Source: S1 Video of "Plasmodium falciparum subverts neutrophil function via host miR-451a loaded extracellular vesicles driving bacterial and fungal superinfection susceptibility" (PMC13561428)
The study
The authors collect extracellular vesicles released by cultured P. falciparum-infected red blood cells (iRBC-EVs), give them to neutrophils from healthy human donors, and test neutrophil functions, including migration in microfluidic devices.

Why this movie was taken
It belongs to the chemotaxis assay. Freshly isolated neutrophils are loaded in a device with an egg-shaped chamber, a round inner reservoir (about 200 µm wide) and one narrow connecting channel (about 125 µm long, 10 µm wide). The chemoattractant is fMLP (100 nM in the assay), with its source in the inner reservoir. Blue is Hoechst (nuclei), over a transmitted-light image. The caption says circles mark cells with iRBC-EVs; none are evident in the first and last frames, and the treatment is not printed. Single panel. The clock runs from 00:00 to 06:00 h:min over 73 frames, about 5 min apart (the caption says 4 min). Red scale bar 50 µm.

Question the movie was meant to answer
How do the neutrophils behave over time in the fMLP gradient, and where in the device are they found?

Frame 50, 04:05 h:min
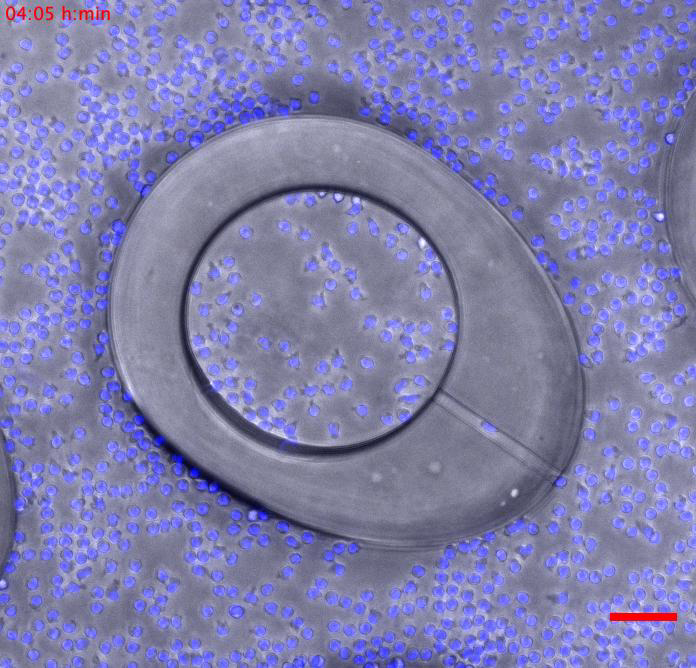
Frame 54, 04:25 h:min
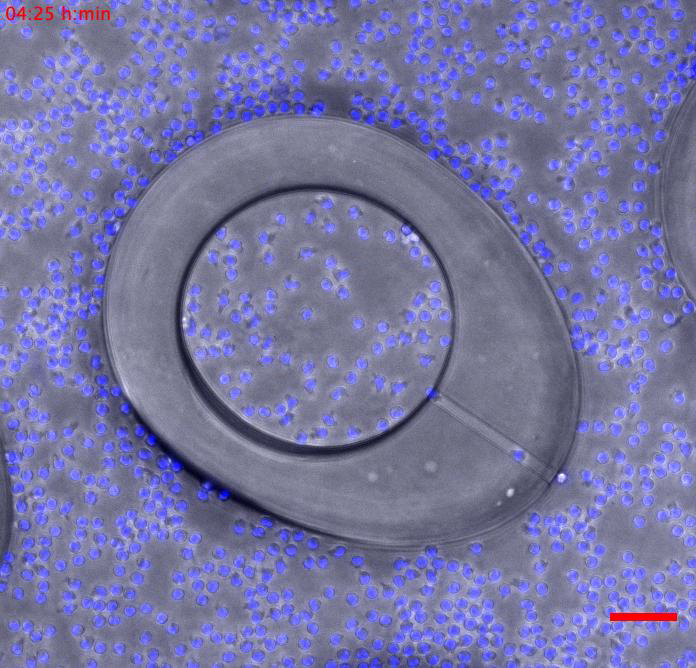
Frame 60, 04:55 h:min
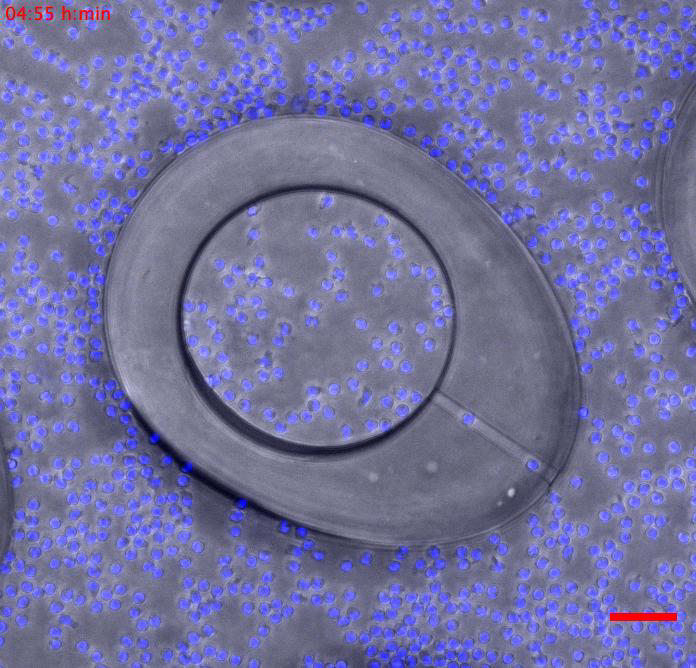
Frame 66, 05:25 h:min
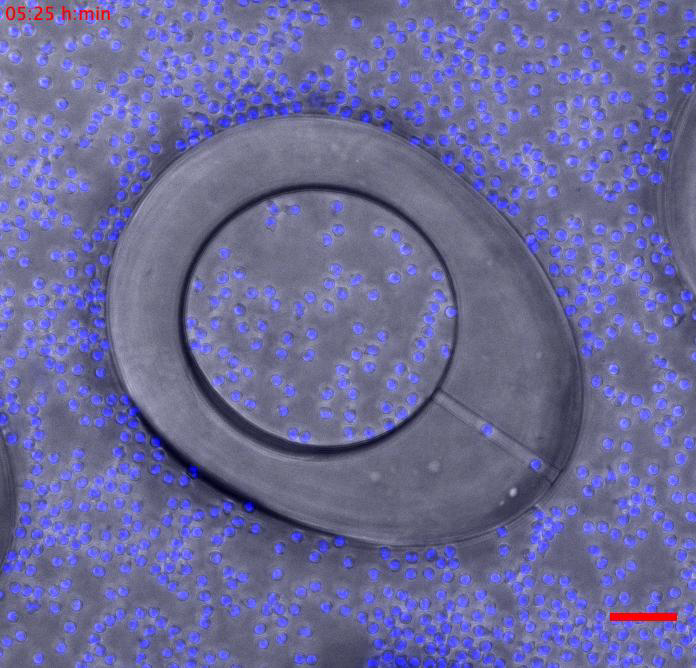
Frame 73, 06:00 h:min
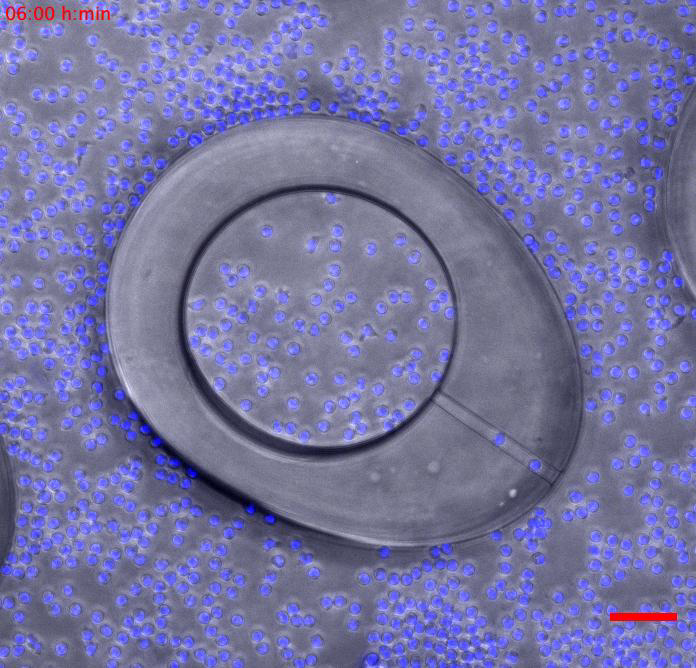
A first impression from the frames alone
Neutrophils lose polarity and motility across the whole device about an hour after net recruitment has stopped. Seen: the reservoir count levels off near 80 from about 03:00, while cells stay elongated and mobile. From about 04:05 they shift less per 5 min step, and by 06:00 most are round inside and outside, with discrete nuclei. Established: FPR1 desensitises, and neutrophil speed in uniform fMLF falls over hours. Inference: guidance and the motor fail separately. Carpet cells presumably saw much less fMLP than reservoir cells, so a shared cause (medium, temperature, light dose, fatigue) may fit better than receptor desensitisation alone. If iRBC-EVs were present, an acquired arrest is also possible, but the treatment is not stated.

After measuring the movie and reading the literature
White blood cells slow everywhere after three hours
In one six-hour movie, human neutrophils inside and outside the bait chamber slow down and become rounder from about three hours on, and neutrophils also slow in two movies without the added bait chemical, so time in the imaged device is a likelier cause than the bait or the malaria vesicles, though this was not tested directly.

The cause cannot be tested here: no late fresh attractant, viability dye, fMLP-free egg device or unilluminated field exists. The first reader's timing also fails. What holds is the behaviour: neutrophils slow in 4 of 4 regions of this one movie.

After registration on the cell-free wall, I asked how far nuclei keep their place over five minutes. Their correlation is 0.04-0.11 in the third hour and 0.47-0.48 in the sixth, in reservoir, near-entrance and distant carpet; the chance-corrected staying fraction rises from at most 0.07 to 0.26-0.31. The wall is steady. Cells still rearrange over 30 minutes, so this is slowing, not arrest. Blind-scored crops that were non-round fell from 23/30 to 1/30 in the reservoir and from 18/30 to 7/30 far away; crops may repeat a cell, and automatic shape scores saw no change.

Slowing begins at about 3:10-3:50 by correlation, while the reservoir count still climbs from 64 at 03:00 to 76 at 04:15. It precedes or overlaps the recruitment plateau, and may help produce it (inference). The regions are not simultaneous: the reservoir leads by 20-40 minutes, and by linked steps perhaps more, which leaves room for a local fMLP contribution.

Neutrophils slow in 2 of 2 swarming movies with no added fMLP, one untreated and one EV-treated. This argues against fMLP or EVs as the only cause. The match is imperfect: S3 rises after about three hours, but S4 declines steadily from the first hour, and both reach a correlation of 0.45 about 50 minutes before the main movie. They also contain fungus and use a different device, so they are imperfect controls.

I favour time on the stage, at about 0.65: ex vivo ageing, confined medium, or Hoechst and light dose, not separable here. Death is unlikely: nuclei stay discrete, and off-device viability is about 97% at 6 h. Published ageing results disagree: rapid migration to fMLF through 48 h in one study, which cites another finding impairment at 6-12 h. A reservoir study assumes a finite ex vivo motility window.

The paper's text and captions, where read, report the percentage entering, not speed over time; main Fig 3 could not be viewed. What is new is only this movie's time course. The practical point is that counts taken late in this movie come from cells already slowing. Low novelty.

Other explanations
1) fMLP-receptor desensitisation or gradient flattening as sole cause: about 0.12. For: reservoir leads by 20-40 min (190 vs 210-230 min) and rounds more; a published fMLP reservoir device stops recruiting at ~90 min as its gradient stabilises. Against: far carpet slows; 2 of 2 fMLP-free movies slow. fMLP was not imaged, so carpet exposure is unknown; desensitisation to endogenous LTB4/CXCL8 is not excluded.
2) Arrest acquired from iRBC-EVs: about 0.06. Treatment of this movie is not printed. Against: untreated S3 slows. For: S4 (EV) rises earlier than S3 (0.30 at 185 vs 245 min), but one movie each.
3) Crowding or jamming: about 0.05. Against: detected totals stay about 800-900 from frame 5, and the sparse reservoir slows. Local clustering was not measured.
4) Drift, focus, display or codec artefact: about 0.03 for the main movie (steady wall). In S3/S4 static background may inflate late correlation; nucleus-based counts agree.
5) Fungus-specific slowing in S3/S4, making them poor controls: not excluded; it would weaken the best explanation and not the observation.
Within the best class, light dose specifically is about 0.25, untested.

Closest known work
Nearest opened: PMC11706505 (passages). Human neutrophils in fMLF gradients after ageing; controls migrate rapidly through 48 h, and it cites Fan et al. (not opened) for chemotaxis impaired within 6-12 h of isolation. Same: loss of migration with ex vivo time. Differs: separate 60-min assays on aged cells, not continuous imaging.
PMC5507070 (passages): fMLP reservoirs with channels; recruitment plateaus at ~90 min, 'well within the time for which humans neutrophils maintain their motility ability ex vivo', so a finite motility window is taken as known. Differs: explains the recruitment stop, not device-wide slowing.
PMC6177179 (passages): Hoechst-stained blood imaged 10 h without attractant; average speeds only in passages seen.
PMC11468280, PMC8718804 (abstracts in search only): Hoechst and light toxicity in other cells.
Left as new: only the time course and regional spread in this movie.

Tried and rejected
Phase correlation failed on a version error; replaced by wall-masked correlation. Linking saturates at high speed, so stay fraction and image correlation are the main measures. Reservoir onset from linked steps (100 min) sits at the edge of the fit range and is affected by saturation; reported, not relied on. Nuclear aspect and rotational symmetry showed no change; blind crops used instead. 'Guidance and motor fail separately, an hour apart' rejected on timing.

